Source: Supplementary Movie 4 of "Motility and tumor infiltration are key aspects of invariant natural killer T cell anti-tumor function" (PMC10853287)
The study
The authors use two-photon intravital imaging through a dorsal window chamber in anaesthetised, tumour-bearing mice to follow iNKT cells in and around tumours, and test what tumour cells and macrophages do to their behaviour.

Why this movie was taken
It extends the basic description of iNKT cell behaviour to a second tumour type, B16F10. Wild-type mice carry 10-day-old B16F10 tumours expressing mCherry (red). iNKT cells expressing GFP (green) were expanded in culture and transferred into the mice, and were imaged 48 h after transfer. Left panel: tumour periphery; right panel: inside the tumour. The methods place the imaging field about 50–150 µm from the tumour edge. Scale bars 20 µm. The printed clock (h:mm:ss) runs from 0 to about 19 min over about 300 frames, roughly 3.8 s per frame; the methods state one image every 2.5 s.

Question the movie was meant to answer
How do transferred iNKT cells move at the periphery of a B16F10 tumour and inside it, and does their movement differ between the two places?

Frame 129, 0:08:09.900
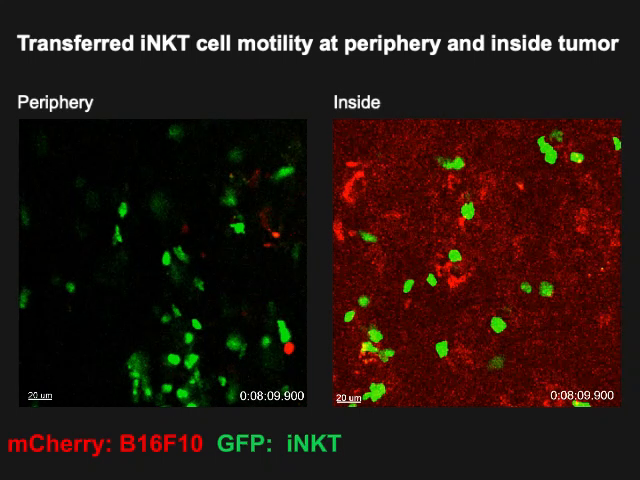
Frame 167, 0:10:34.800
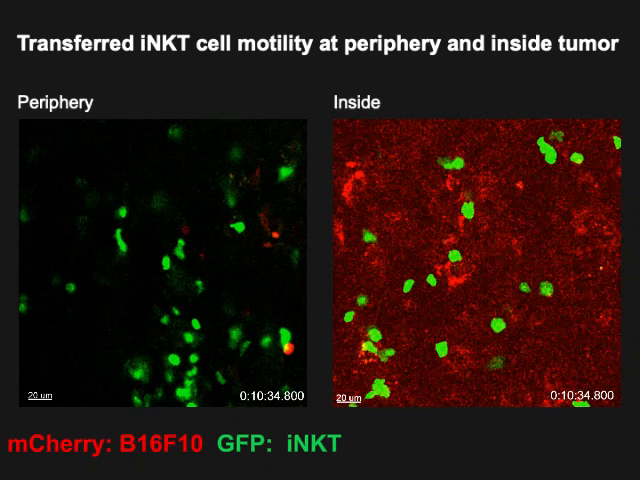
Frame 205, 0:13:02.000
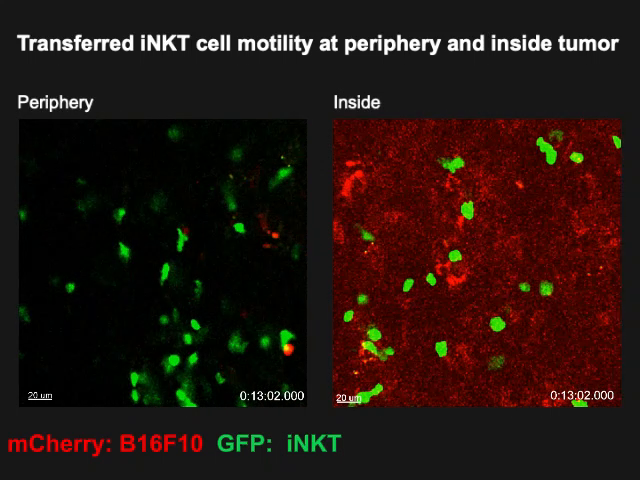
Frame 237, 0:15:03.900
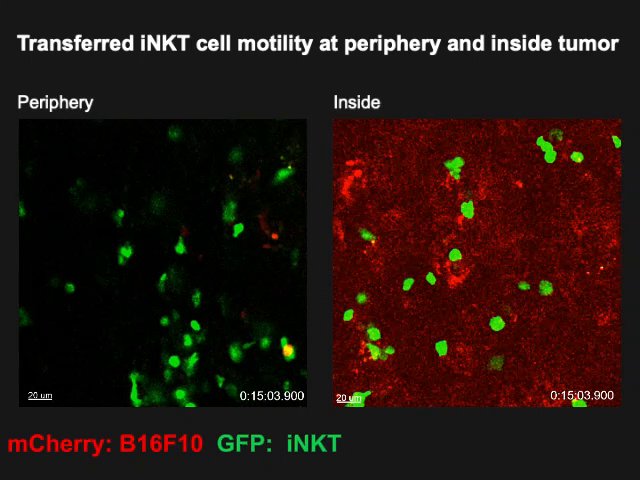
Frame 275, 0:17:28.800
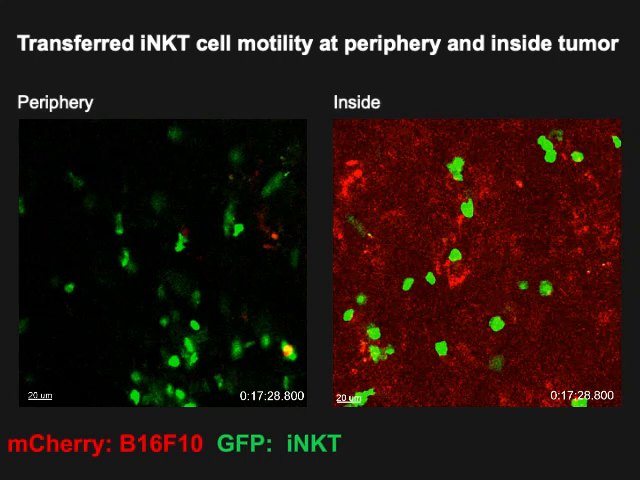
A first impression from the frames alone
An iNKT cell retreats from, returns to, nearly releases and then covers one mCherry-positive body. Seen: GFP–mCherry overlap begins at about 8:30–9:00, falls to a small tip near 11:50, then spreads over almost the whole body by 14:10. GFP lies on both sides from about 15:04 and mostly on the far side later. The body stays round and mCherry-positive, and it appears to shift only a couple of micrometres. Inference: rather than a fixed synapse, the cell seems to slide over or around its partner while remaining attached. Pulling on it, partial engulfment or crossing above it in depth are possible. Parental B16 is reported to be a poor direct iNKT target, so a ten-minute attachment calls for explanation: the body could be a dying fragment or lie on or in an unlabelled CD1d-positive phagocyte.

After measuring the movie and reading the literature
Immune cell crosses one red tumour body
In one event at the edge of a mouse melanoma, a green immune-cell object draws back from a red, apparently tumour-derived body, returns, overlaps it and ends on both sides of it, while the body neither moves more than the tissue nor shows damage; the flat movie cannot show whether the two truly touch.

What cannot be settled comes first: this is one event in a flat, saturated movie with no depth, macrophage, CD1d or death label. Contact, adhesion and cause are untested.

The sequence itself is real. At the B16F10 periphery a GFP-positive iNKT object lies above a rounded mCherry-positive body about 10 um across. It comes within about 1 um, withdraws to 5 um near frame 103, returns, and begins to overlap the body at frame 133, about 8:25. Overlap rises to 42%, falls to 2-7% at frames 181-192, and passes 90% by frame 222. GFP ends on both sides, with the larger lobe beyond the body for several minutes.

Three details narrow the reading. The GFP is a band crossing the face, not an even coat. The body is not pulled: its 3.2 um downward shift matches 2.8 um of drift in red landmarks. Attachment may not be continuous: after correcting for bleed-through the longest unbroken overlap is 109 frames, about 7 min, so the small tip near 11:50 may have been a full release. Body brightness and shape barely change, giving no sign of killing.

I favour a motile cell squeezing across an obstacle. It crosses at 3-4 um/min, within its own free range, and 5 of 7 other tracked objects also pause, though several hardly move. Five of five conservative tracks, and 9 of 12 cruder ones, also head down the image.

Chance tests are mixed. Decoy bodies near GFP cells matched the event in 0 of 458 sites at a strict cut-off, which speaks against mere passage. A looser search gave 7 of 337 new-contact sites reaching 80% cover and 32 of 337 reaching 60%, each with at least 100 frames of contact. Sites overlap, and the real event failed that search's clear-interval rule, so these are rough guides. The event looks uncommon but not beyond chance. The object may also be two cells.

The full sequence was not seen in 0 of 5 other movies on a limited search; looser contacts appear in two. The paper uses Movie 4 only for displacement and velocity; Fig. 3 counts contacts in fixed MC38 slices.

Nearest opened work is PMC7681101, where CD8 contacts with B16 averaged 3.9 min without and 49.4 min with cognate antigen. B16 without added CD1d does not activate iNKT cells (PMC11660903). What remains new is a single iNKT example of a familiar behaviour.

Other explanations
1. Overlap at different depths, no contact: about 0.25. For: flat image, saturated GFP, full-strength red beneath; chance overlaps of similar length occur at empty sites. Against: the cell's lower edge halts at the body's rim, not decisive. Methods list time-lapse and 3D stacks separately, hinting at a single plane; inference only.
2. Specific adhesive engagement (kinapse-like) with the body or an unlabelled CD1d-positive phagocyte: about 0.15. For: return, long cover, near-still ending, strict decoy test 0 of 458. Against: no label for any of it, B16 without added CD1d does not activate iNKT cells, looser decoy test, one event.
3. Engulfing or pulling: about 0.03. Against: body moves with tissue; crossing band, not a closing rim.
4. Two touching GFP cells, compatible with 1-3: about 0.15. For: object about 200 px against 45-128 px in other tracked cells, dumbbell at frames 20-118. Saturation hides a boundary.

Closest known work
Nearest, opened: PMC7681101. CTLs with B16 in mouse liver: mean contact 3.9 min without and 49.4 min with cognate antigen; many cognate CTLs stay on or surround tumour cells. Same: live lymphocyte-B16 contact. Differs: CD8 cells, liver, many cells, caspase reporter.
PMC7387409 (opened): GFP OT-I cells in mCherry B78 (B16-derived) melanoma; 4.27 um/min at the periphery, some cells stationary and probing on tumour cells. Differs in cell type and known antigen.
PMC11660903 (opened): B16 does not activate iNKT cells unless CD1d is added.
PMC5775504 (abstract only): durable T cell contact without a stable synapse, in vitro. PMC4438604 (abstract only): NKT intravital imaging review.
Left as new: only that one transferred iNKT cell shows such a sequence at one body beside a B16F10 tumour.

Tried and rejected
Pulling of the body: drift explains its shift. Distinctive arrest: not distinctive, other objects pause too. Killing: no sign within the movie. Complete coating: rejected. Unbroken attachment: not supported after bleed-through correction. Crosstalk as the source of the overlap: rejected, green in the body 25-28 before, about 190 after. One cell or two: unresolved. Chance overlap: strict decoys 0 of 458, looser decoys 7-32 of 337, so neither excluded nor ordinary. In a check the automated event rule returned False for the real body, because it required 95 s clear before contact and the second approach began sooner; the positive control therefore failed that rule, and its counts are only a rough guide.

